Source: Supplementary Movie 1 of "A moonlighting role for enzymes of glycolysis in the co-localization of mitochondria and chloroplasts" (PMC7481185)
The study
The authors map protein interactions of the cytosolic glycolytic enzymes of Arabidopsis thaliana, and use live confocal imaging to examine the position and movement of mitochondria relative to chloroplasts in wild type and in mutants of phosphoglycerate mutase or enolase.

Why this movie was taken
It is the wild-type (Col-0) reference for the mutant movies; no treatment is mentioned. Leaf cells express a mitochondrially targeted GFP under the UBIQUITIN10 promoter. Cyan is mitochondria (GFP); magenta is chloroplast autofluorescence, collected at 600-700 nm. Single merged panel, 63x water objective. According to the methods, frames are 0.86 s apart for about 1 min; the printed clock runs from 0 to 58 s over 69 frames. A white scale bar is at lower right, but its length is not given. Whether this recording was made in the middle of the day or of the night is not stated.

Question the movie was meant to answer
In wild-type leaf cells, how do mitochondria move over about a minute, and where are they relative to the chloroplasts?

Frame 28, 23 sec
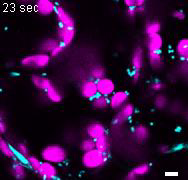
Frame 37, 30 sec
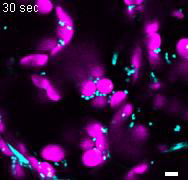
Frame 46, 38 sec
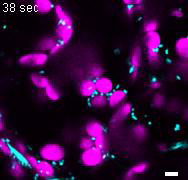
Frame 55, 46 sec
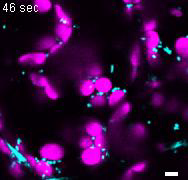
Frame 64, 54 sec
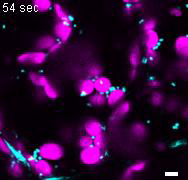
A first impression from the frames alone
Four successive mitochondrial arrivals follow one path to the same chloroplast rim. Seen: signals sharpen in the gap at about 24-25, 29-30, 39 and 46 s and reach the same rim at about 28, 35, 43 and 48 s, then are lost over or beside that chloroplast. Established: myosin XI carries plant mitochondria along actin, and cytoplasmic strands channel traffic. Inference: a lasting track or narrow strand delivers mitochondria preferentially to one chloroplast, and they then go under or over it. Local streaming could do the same.

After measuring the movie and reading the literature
Mitochondria follow one another down a single lane
In one normal leaf-cell recording, five separate mitochondria or small groups travelled one after another, in the same direction along the same narrow line to the edge of one chloroplast, which is most simply explained by a lasting internal track that was not itself imaged.

Leaf mitochondria are carried mostly by myosin XI on actin, often inside thin strands of cytoplasm. Are the repeated arrivals at one chloroplast in this wild-type movie real, and do they mean more than that?

They are real. Single mitochondria or small groups come into focus in the dark gap, run down to the right-hand rim of the round central chloroplast, and are lost beside or over it. Tracking recovers the four reported passes and an earlier fifth. All 5 of 5 run the same way along one curve with 0.34 um of lateral spread, less than a mitochondrion's width, at projected speeds of 1.9-3.3 um/s. Shifting the same line 6 px or more to either side finds none. Among 250 random lines that contain mitochondria, 5 carried four or more one-way passes; 4 of these lie on this path and 1 on a second lane.

What is untested comes first in judging the cause. No actin, vacuole membrane or depth was recorded. The simplest inference is a lasting strand or actin bundle tilted to the focal plane. Motor transport and a stream confined to the strand cannot be told apart. A broad stream is unlikely: a mitochondrion 3 um to the left hardly moved while the first pass ran by. The right side is less tidy: a small group there moved up and out of focus, then came down again alongside the first pass. That also leaves open some return of the same objects through other depths.

Preferential delivery to this chloroplast is not supported. It is one chloroplast, arrivals elsewhere were not counted, and one more mitochondrion reached the same rim by another route. Arrivals stay in plane no more than about 3.5 s, but docking out of plane is not excluded.

Of two other movies, pgam1/2 has a lane with 5 passes one way and 1 the other. The enolase movie is nearly motionless and cannot test the point. With one recording per genotype and different magnifications, no genetic conclusion follows.

The source paper shows this recording as Fig. 6a, describes mitochondria moving around and attaching to chloroplasts, and plots one crossing in Fig. 6e. I found no account of repeated use of one path; supplementary figure images could not be opened, only their captions. Mitochondria sharing actin bundles in root hairs, and F-actin-dependent runs in mesophyll, are published. What remains is one clear leaf-cell example of a known behaviour.

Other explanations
1. Broad streaming carrying everything nearby: about 5-7%. For: one direction; a group 2-3 um to the right also moved down during the first pass. Against: the left neighbour stayed nearly still, and the right group had just moved the opposite way. These may lie in other cytoplasm.
2. Streaming confined to a thin strand versus motors on each mitochondrion: not separable here. Speeds of 1.9-3.3 um/s between passes rule out only steady uniform flow, in projection.
3. Unrelated paths at different depths projecting onto one line: about 5%. For: single plane. Against: lateral spread, shared direction, similar dim-to-sharp entry.
4. Drift, focus change or spliced frames: under 2%. Drift at most 1 px per frame; frame-to-frame differences even.
5. The same objects looping back: about 10%. For: one group beside the lane left the plane upward and came back, so return through other depths is possible. Against: no return on the path itself; objects differ in size (about 17-69 px).
6. Attraction or capture by the enolase-PGAM-PK bridge: about 5-10%. For: arrivals end, in plane, at a chloroplast, and docking out of plane is not excluded. Against: no in-plane stay beyond about 3.5 s; a lane also exists in pgam1/2.

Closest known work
Nearest: PMC3953408 (opened): many mitochondria travel and turn on the same imaged actin bundles in Arabidopsis root hairs. Same: several mitochondria share one track. Differs: root hair, actin imaged, no chloroplast.
PMC7935954 (opened in part): Arabidopsis mesophyll mitochondria show F-actin-dependent directional runs and F-actin-independent wiggling by chloroplasts. Same: leaf cell and organelles. Differs: no repeated use of one lane in the passages read.
PMC2694364 (opened): root-hair trajectories follow actin filaments; fast, continuous movement on prominent tracks.
PMC2504477 (opened): most vigorous organelle movement lies in strands with actin cables (epidermal cells).
PMC4591342 (opened): mitochondria and a flow tracer share velocity profiles, favouring streaming.
PMC8136767 (opened): models mitochondria on cytoskeletal strands in hypocotyl.
PMC13012880 (opened): mesophyll mitochondria average 0.56 um/s; the passes here are selected fast ones.
Left as new: only the particular instance, five successive one-way passes ending at one chloroplast rim in a leaf cell.

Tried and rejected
- Component-based transit detector: failed its positive control (0,0 on the focal path); its counts are discarded. The shear detector finds the path (5,0).
- The 1 of 357 figure includes many empty tubes; replaced by tubes that contain mitochondria.
- Claim that neighbours on both sides stood still: withdrawn. The right-hand group moved up, then down, in frames 1-13.
- Claim that lack of capture is shown: narrowed to no lasting stay in the focal plane.
- Per-pixel revisit counts: flickering outlines of still mitochondria inflate the enolase movie; not used.
- Regular timing: intervals 17.6, 6.6, 7.6, 5.6 s; too few for periodicity.
- Cargo size against speed: n=5, no clear trend.
- Matching Fig. 6e to this path: its line is not given.

